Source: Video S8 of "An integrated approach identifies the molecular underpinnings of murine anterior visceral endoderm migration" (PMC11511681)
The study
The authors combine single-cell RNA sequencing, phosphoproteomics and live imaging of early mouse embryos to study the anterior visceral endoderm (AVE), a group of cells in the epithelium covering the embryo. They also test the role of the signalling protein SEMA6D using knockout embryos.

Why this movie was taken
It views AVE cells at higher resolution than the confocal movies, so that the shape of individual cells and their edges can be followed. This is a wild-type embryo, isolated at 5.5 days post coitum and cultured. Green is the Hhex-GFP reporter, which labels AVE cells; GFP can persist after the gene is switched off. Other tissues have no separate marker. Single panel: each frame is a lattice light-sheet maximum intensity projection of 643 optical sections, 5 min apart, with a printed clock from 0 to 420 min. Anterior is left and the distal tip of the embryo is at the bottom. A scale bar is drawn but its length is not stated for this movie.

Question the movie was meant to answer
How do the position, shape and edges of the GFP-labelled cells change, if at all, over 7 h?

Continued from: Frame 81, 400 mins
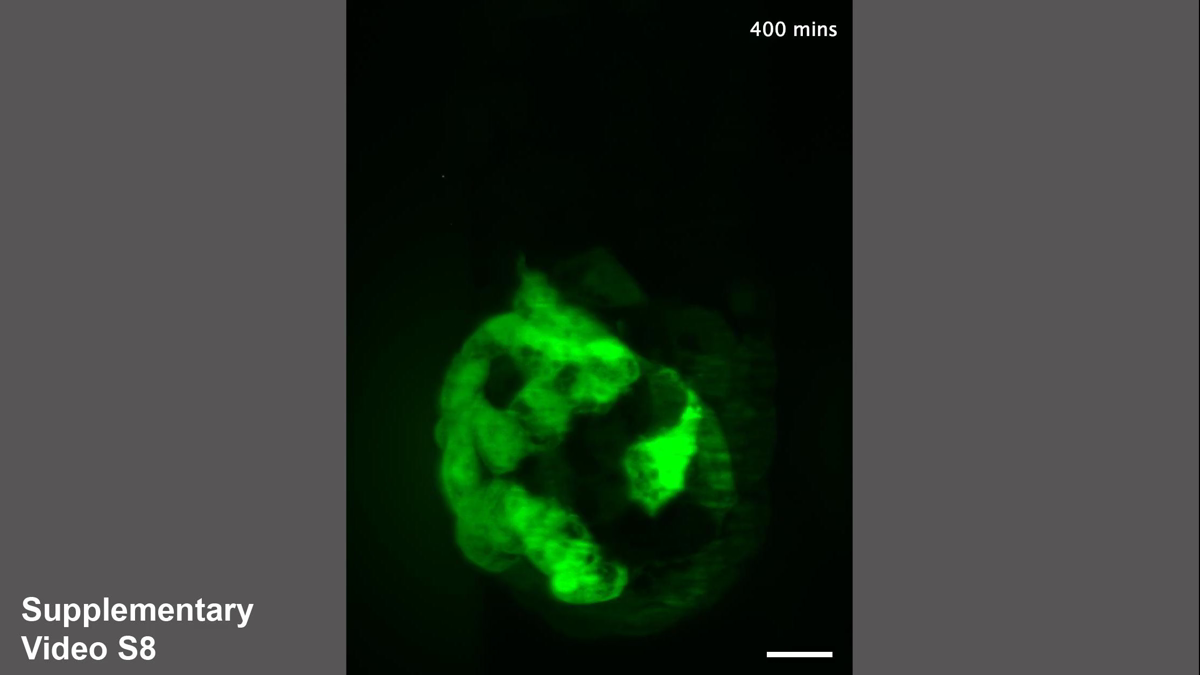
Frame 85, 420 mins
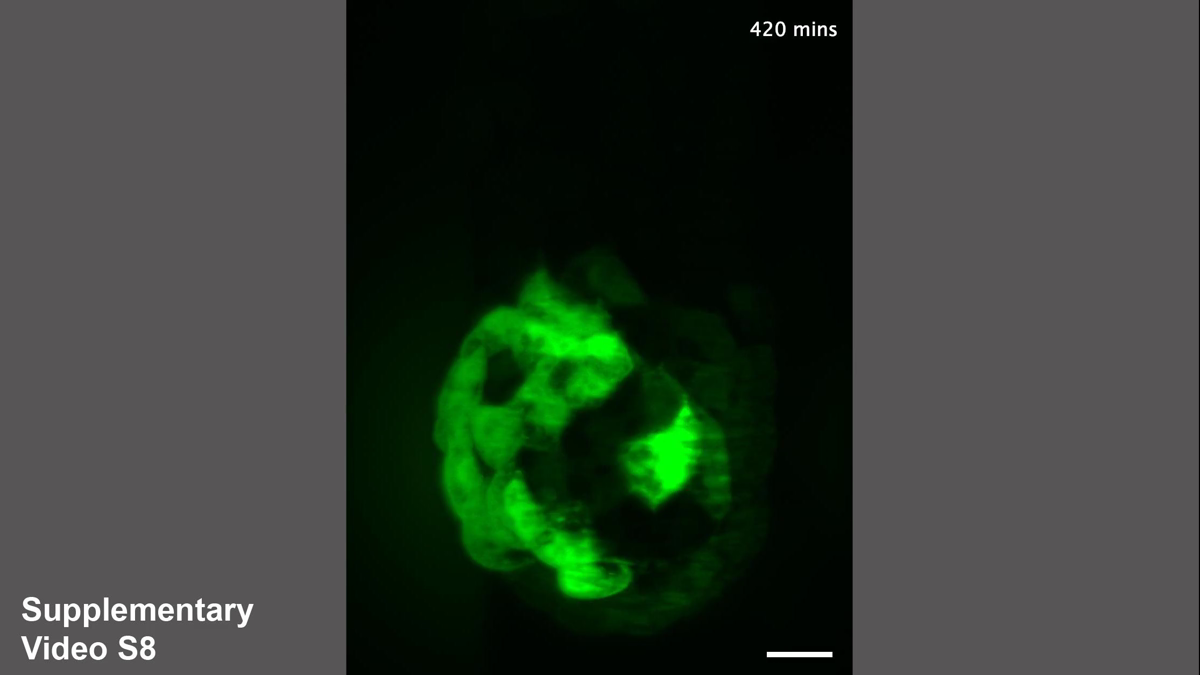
The AVE's front withdraws its last probe while holding its ground: the spike shrinks until little remains at 420 min, yet the broad wedge beneath it persists. This supports the cell body having filled the protrusion, although the central cells behind barely move.

The posterior-side cell shortens its neck into a pointed cone, with a vesicle-rich side facing the gap. The dim, outlined cell still lies between it and the central group, direct support for GFP-low cells occupying at least part of the clefts.

The distal cells thin: their vesicle-filled proximal edge fades from 410 min, leaving dim spots, while the posterior-facing end becomes a rimmed lobe. Flattening or withdrawal could explain this; neither membrane nor death is marked.

Over 7 h, the compact cap has become an anterior arc with separated cells. The anterior front now stands about twice as high above the distal tip as at 0 min, and the most proximal part somewhat more. Most of the margin's climb came between about 165 and 255 min, and later probing added little. The bright distal cells have slid anteriorly off the posterior side of the tip, which weakly positive cells now cover, but they remain low on the embryo, while one bright cell stays apart posteriorly. The group has thus moved unevenly and spread as it moved.

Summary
The AVE is a migrating group within the visceral endoderm, the epithelium around the epiblast. From other work, its cells move proximally up one side, and their secreted Nodal and Wnt antagonists confine the primitive streak to the opposite side. Here, strongly Hhex-GFP-positive cells began as a contiguous distal cap (0 min). They first probed individually: a posterior-side cell extended and then lost a long protrusion by 110 min, while fine processes grew on the anterior flank. Clefts opened from about 130 min, and the anterior group spread by 165 min. The main advance came between about 165 and 255 min, when the anterior and central margin climbed over a nearly fixed distal tip. A leading finger grew from 190 to about 245 min and collapsed by 265 min, but cell bodies kept the ground. Thereafter the front almost stopped; a second finger (345 min) shortened into a broad wedge that persisted to 420 min. Probing is probably driven by actin and myosin, which are unlabelled. By the end, the cap was an open arc around a dim region, with one bright cell apart posteriorly and others low on the embryo, no longer covering the posterior side of the tip.

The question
Largely answered for position, shape and edges. Position: the anterior front roughly doubled its height above the distal tip (0 versus 420 min), with most of the margin's climb at 165–255 min, and the bright distal cells slid anteriorly around the tip while weakly positive cells covered the ground behind. The posterior-side cell gained little, so migration is uneven; this difference makes drift or rotation alone unlikely, though tilt and near–far overlap may affect distances. Shape: cells changed from a packed cap to rounded, stretched and spindle forms (110, 240, 345 min). Edges: an uneven margin gave way to spikes, long fingers and blunt wedges (110, 240, 345, 420 min). Single-cell speeds, complete tracks and neighbour exchange are not resolved, because GFP-low cells and membranes are unmarked.

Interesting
First, the advance had a burst and a plateau. The front slowed several-fold after about 255 min, not far below the upper limit of the weakly positive visceral endoderm. AVE cells are known to halt at the epiblast–extraembryonic boundary (PMC3042994) and then move sideways without projections (PMC4216468); here protrusions continued, so arrival is only a possibility. I am confident of the slowing, not its cause. A boundary marker would test this.

Second, the first finger rose while bodies advanced, but the second grew and shortened with little further gain. In other embryos long protrusions extend, partly retract and extend again, and are thought to probe the path (PMC2914637). Reach and body movement may therefore be separable; confidence is moderate, from two examples. Membrane and F-actin reporters with local Rac inhibition could test it.

Third, the surrounding epithelium seems to move too. A weakly positive band rose just ahead of the front, weakly positive cells came to cover the distal tip, and a dim outlined cell was visible in a cleft by 395–420 min. Another wild-type embryo of the same study also ended with bright cells around a dim region and a weaker distal crescent. GFP-low cells may intercalate or flow round the AVE; a ubiquitous membrane label with three-dimensional tracking would show this.

Signal also became several-fold brighter, and the brightest cells, including the posterior-side one, saturate the display. GFP accumulation, compaction or better optical access could explain this, so brightness should not be read as differing Hhex expression.

